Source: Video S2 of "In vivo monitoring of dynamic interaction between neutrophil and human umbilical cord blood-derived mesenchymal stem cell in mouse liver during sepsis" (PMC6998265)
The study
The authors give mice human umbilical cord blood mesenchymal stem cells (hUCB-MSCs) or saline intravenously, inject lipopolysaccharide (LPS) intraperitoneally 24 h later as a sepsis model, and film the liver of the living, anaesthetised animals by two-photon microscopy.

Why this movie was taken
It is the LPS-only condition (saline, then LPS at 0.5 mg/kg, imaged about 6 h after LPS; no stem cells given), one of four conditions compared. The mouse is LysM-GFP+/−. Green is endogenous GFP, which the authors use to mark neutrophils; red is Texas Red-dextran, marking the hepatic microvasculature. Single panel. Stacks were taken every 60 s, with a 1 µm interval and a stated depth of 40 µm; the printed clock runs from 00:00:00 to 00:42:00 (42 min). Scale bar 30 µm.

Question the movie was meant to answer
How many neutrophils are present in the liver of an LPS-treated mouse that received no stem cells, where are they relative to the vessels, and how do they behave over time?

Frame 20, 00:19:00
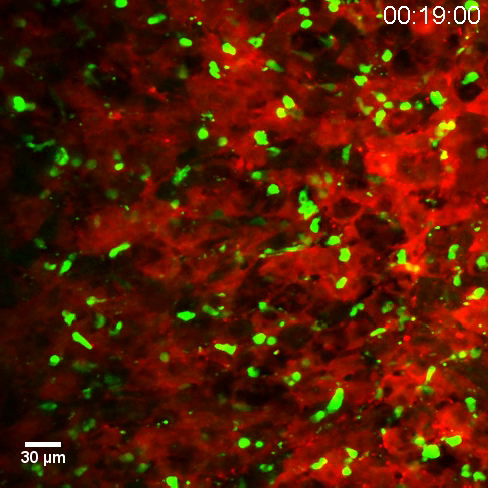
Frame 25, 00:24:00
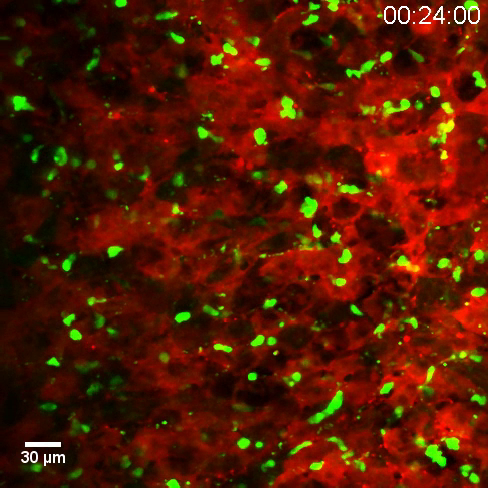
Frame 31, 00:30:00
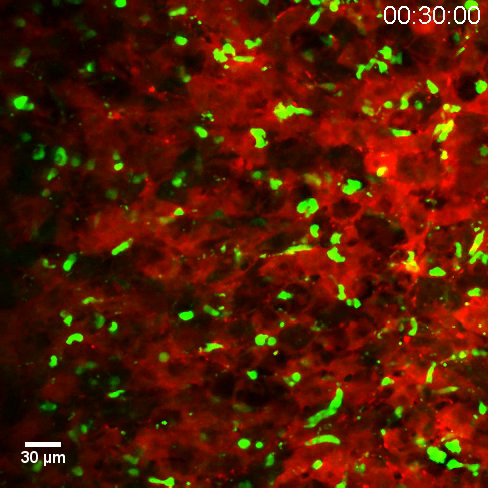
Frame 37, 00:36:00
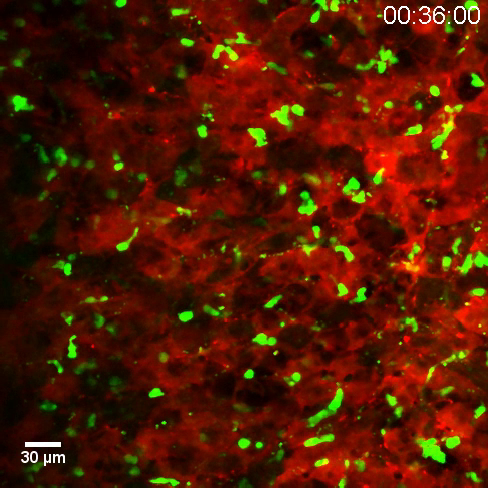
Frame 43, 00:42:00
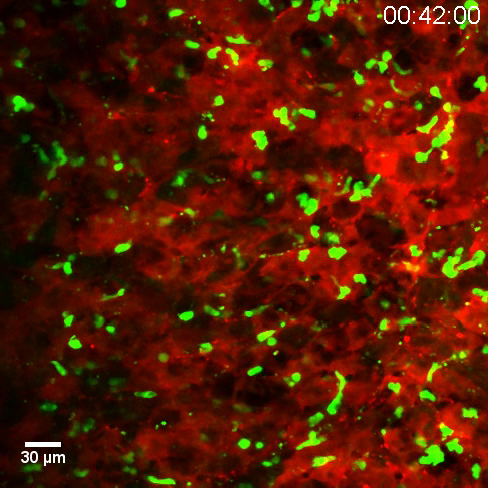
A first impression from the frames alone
A single crawler stops and its resting place later becomes a cluster. Seen: the neutrophil that stretches and bends along the island border at 19-23 min is compact by 24 min. A body at the same place then stays within roughly 10 µm, becoming ragged and lobed. From about 35 min other bodies join there, and by 39-42 min a multi-lobed group occupies the site. The earlier notes treat the crawl and the later group as separate events. Inference: the arrested cell, or the spot where it stopped, may seed the later gathering. Established from other tissues: early neutrophils can recruit others through LTB4 and chemokines. A pre-existing sticky or damaged spot would give the same order of events.

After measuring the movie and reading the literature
Two neutrophils meet; others join the spot
At one spot in an LPS-treated mouse liver, a neutrophil that seemed to stop alone and attract others was met within one to two minutes by a second neutrophil leaving a neighbouring clump, so this cluster did not start from one stopped cell; what drew the cells there is untested.

What cannot be tested comes first: there is one LPS-only movie, apparently flattened in depth, with no death dye, chemokine or receptor block. The cause of the gathering is therefore open. What follows concerns one site.

The first reader saw a neutrophil crawl along the border of a dextran-poor island, stop, and later become the site of a cluster. The place and its growth are real. It is almost empty for 20 frames; then green within 15 µm rises in steps from under 2 to about 50-58 units. The field does not drift and no frame is repeated.

The decisive detail is who arrives. Cell A comes down from above and bends along the border in frames 22-23. In those same frames a process reaches out of a clump about 40 µm to the left, detaches as a streak (B), and in frame 24 meets A. The clump loses 110 µm2 while the object at the site gains 89 µm2. So the compact body is most simply two cells, and A's arrest cannot have called B. The clump had also sent out a process in frame 19, so B may not have been responding to A at all. A third cell joins by frame 29, before the stated 35 minutes, and another bridges over by frames 41-42.

Does stopping predict gathering elsewhere? Usually not: trackers that do catch this site find growth after only 1 of 29, 2 of 30 and 2 of 23 arrests, this site included. But the evidence is mixed. The mid-right site is a genuine counter-example, and 6 of 11 top-gain sites held about one cell's signal for 8-20 frames before growing. Nearby cells move inward more after frame 25, yet the shift (+0.46) is just short of the 95th percentile for other points (0.475), with few steps. Seeding by a resting cell is thus contradicted here, not across the field.

The same measurement finds no cluster of this size in four other condition movies, which hold far less green; the stem-cell swarm movie starts with its cluster formed.

The paper uses this movie for counting neutrophils, shows leukocyte foci in fixed LPS liver, and describes swarming only near stem cells. A stopped pioneer seeding a swarm is published in zebrafish wounds, as is cooperative clustering. What remains is one example of a clump losing a member to a new cluster: modest, and of a known kind.

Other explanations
1. Reader's hypothesis at this site: the arrested cell seeds the cluster. About 0.08. For: A arrives first and the place later grows; 6 of 11 top-gain sites had about one cell's signal for 8 or more frames before growth. Against: B had left the clump before A became compact.
2. A while still crawling, or A-B contact, recruits later cells (relay). About 0.17; can overlap with the best explanation. For: C and later arrivals follow contact; inward bias appears after f24-25. Against: the shift is within the 95% null; no signalling marker; B's clump had already sent out a process in f19.
3. Passive jam or overlap in projection at different depths. About 0.10. For: the field fills up (bright-green fraction 0.031 to 0.044) and depth seems flattened. Against: B's transfer is seen directly, and the group persists about 18 min.
4. Damaged or imaging-injured spot: one possible cause within the best explanation. Fixed specks flank the site from f1 but also lie all over the field; no death dye; undecidable.
5. Lateral drift or repeated frames: excluded. Static specks stay visible to the end, against a focus shift.

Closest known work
PMC8298094 (opened at matching passages), nearest: zebrafish wound; a single pioneer stops, rounds up and becomes the swarm centre, first joiner on average 36 min later. Same: neutrophils gather where one came to rest. Differs: mouse liver after LPS, a second cell within 1-2 min. The reader's hypothesis is therefore already published as a kind.
PMC7372224 (opened at matching passages): zebrafish; cooperating pioneer neutrophils, contact with necrotic tissue or other clustering neutrophils. Closer to a two-cell start; differs in organ, wound and calcium readout.
PMC6998265 (source, opened): swarming near stem cells in the same organ.
PMC5770890 and PMC10777075 (not opened): abstracts on neutrophil behaviour in liver ischaemia-reperfusion and on late swarming on a chip.
Lammermann 2013 did not come up as an openable paper.
Left as new: one example of a cell leaving a clump and co-starting another cluster in LPS liver.

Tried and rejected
Single-cell seeding at this site: rejected because B left before A compacted. A general arrest-then-growth rule: 0 of 14 with the strict tracker, which missed the site and so cannot count alone; relaxed trackers catch the site and give 1-2 of 23-30 including it. My own earlier statement that no long-resting single cell precedes growth at the other nodes: withdrawn; the mid-right site had about one cell's signal for 9+ frames before growth, and 6 of 11 sites show 8-20 such frames. Place-level comparison: one-cell places change by -2.2 on average v +1.0 at empty places, but large gains are 1.4% v 0.2%; non-independent, with regression to the mean. Directional bias: borderline against the null. Lateral drift, repeats: excluded. Loss peaks and three test traces in a check: uninformative.

